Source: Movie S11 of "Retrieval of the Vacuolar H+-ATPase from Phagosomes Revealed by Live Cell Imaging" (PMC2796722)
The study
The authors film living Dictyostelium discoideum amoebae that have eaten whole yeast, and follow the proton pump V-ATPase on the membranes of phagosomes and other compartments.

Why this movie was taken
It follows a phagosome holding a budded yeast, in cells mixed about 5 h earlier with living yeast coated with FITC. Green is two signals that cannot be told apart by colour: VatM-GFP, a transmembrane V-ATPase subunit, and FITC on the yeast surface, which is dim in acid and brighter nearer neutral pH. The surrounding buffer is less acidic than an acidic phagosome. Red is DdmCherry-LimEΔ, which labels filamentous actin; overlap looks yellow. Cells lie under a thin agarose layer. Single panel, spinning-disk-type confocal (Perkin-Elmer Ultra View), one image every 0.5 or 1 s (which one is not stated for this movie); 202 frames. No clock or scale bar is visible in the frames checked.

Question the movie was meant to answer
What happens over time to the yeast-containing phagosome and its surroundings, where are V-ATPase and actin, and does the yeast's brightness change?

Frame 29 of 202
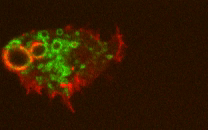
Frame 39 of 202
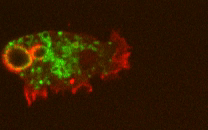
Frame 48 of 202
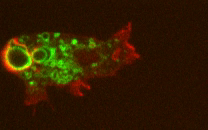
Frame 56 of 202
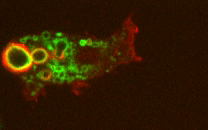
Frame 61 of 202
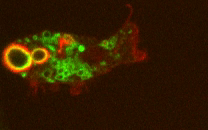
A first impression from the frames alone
The opened phagosome membrane lifts off the yeast just where the actin coat was thin. Seen: before the step, LimE is weak on the mother's upper flank and thin on the bud's cell-facing side, and these are where a space or a detached arc appears at 43-48. Sides with thick actin stay tight against the yeast. The spaces close by about 51-54 as actin fills in. Inference: F-actin may act as a mechanical corset, so sudden influx or relaxed tension inflates only unsupported membrane. The outward face, with the thickest actin, is where the mother is later uncovered, so the lifted sites need not be the pore.

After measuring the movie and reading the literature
Opening phagosome bulges beside thin actin, cause untested
When an amoeba's yeast-filled compartment begins to open to the outside, its membrane stands away from the yeast on sides where the surrounding actin had been thin, but those sides often also face the cell interior, so the actin cannot yet be called the cause.

The strongest claim does not pass its own test in this movie. LimE thickness before opening and lift-off around the mother are related as the first reader said (rho -0.42), but neighbouring sectors are not independent, and the rotation test gives p=0.17. Membrane position was read from the LimE peak itself; a green-only measure could not tell membrane from vesicles and gave no relation. No drug or force test is available.

What is seen is still worth stating. As the yeast brightens between frames 42 and 43 (86 to 139), spaces appear at the mother's upper shoulder and along the bud's cell-facing side. Shoulder LimE was 96-145 and separation 2.75-5 px; the outward and lower face had LimE 152-238 and 0-1.75 px. Near the neck, two actin-rich sectors also scored gaps. The bud's lifting side was nearly at cytoplasmic level.

The stated ending is half right. The shoulder narrows as actin rises from 91 to 202. The bud's space becomes a vacuole and is driven off by an actin tail, as the paper's Fig. 6B shows.

By eye, the expanding side is actin-poor in 3 of 3 premature events with LimE (S11, S10, S13). By measurement it is significant in 1 of 2: S13, rho -0.68, p 0.02. There, six lifted sectors are all thin, but seven other thin sectors did not lift. S5 and S7, normal exocytosis, show no abrupt lift-off. Bare flanks before opening did not lift visibly.

Direction is the serious rival. In S13 the direction of the cell interior predicts the gap about as well (rho 0.73, p 0.10), and on the S11 bud actin and direction are nearly the same variable (-0.93). Only the mother's shoulder separates them: direction does not predict its gap (0.08). But vesicles already lay outside that shoulder, so membrane delivery is also possible.

The paper reports expansion in 11 of 14 events and suggests osmotic inflow. Its schematic places expansion away from the plasma membrane, with actin only at the later neck. In the passages read it does not link site to earlier actin. Elsewhere, coats are thought to stabilise fused secretory vesicles. What remains new is small: an uneven coat present beforehand may mark the side that lifts. Many events, scored for actin and direction separately with an independent membrane marker, would decide it.

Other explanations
1) Geometry (free space toward the cell interior), about 40% as main cause, can coexist. Tested: S13 direction alone rho=+0.73 (p=0.10), as strong in size as LimE, and LimE and direction are correlated (-0.77); S11 bud LimE-direction -0.93, so not separable. Against: on the S11 mother direction does not predict the red-green gap (rho 0.08, p=0.48); the lift is on a side flank. 2) Local fusion of V-ATPase vesicles, about 20%: green layers outside the shoulder before the step; endosomes incorporated during expansion in S12 (source text). 3) Unrelated vacuoles against the yeast: under 5% for the bud (its arc pinches off as a vacuole; in S10 one membrane encloses yeast and space), about 15% for some shoulder arcs. 4) Focus or channel offset: under 5%, since most sectors stay at 0-1.75 px.

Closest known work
PMC2796722 (source, opened): nearest; same expansion, vacuole, influx and cell-facing placement in its schematic. PMC7348895 (opened, passages): actin coats on fused secretory vesicles stabilise them and act against hydrostatic pressure. PMC3388092 (opened, passages): pancreatic coat forms after fusion, evenly over the granule, argued to stabilise; cites Nemoto 2004, not opened. PMC4359923, PMC6700138, PMC10581180: abstracts only. LEFT AS NEW: only that, in a phagosome, an uneven coat present BEFORE opening may predict the lifted side.

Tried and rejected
S13 and S10 circle fits of a check missed the yeast and were discarded; a grid-search circle replaced them. Naive sector p-values (0.04; 0.007 without neck) rejected as non-independent. Green-only gap rejected: finds similar gaps before the step. S10 not scored: a neighbour's actin contaminates one side and slack around the bud predates the step. Splice, duplicate and intensity artefacts not found. Six searches (26-28, 35-37) found no report of phagosome bulging at coat gaps. Cannot be run here: actin disruption, independent membrane marker, many events.

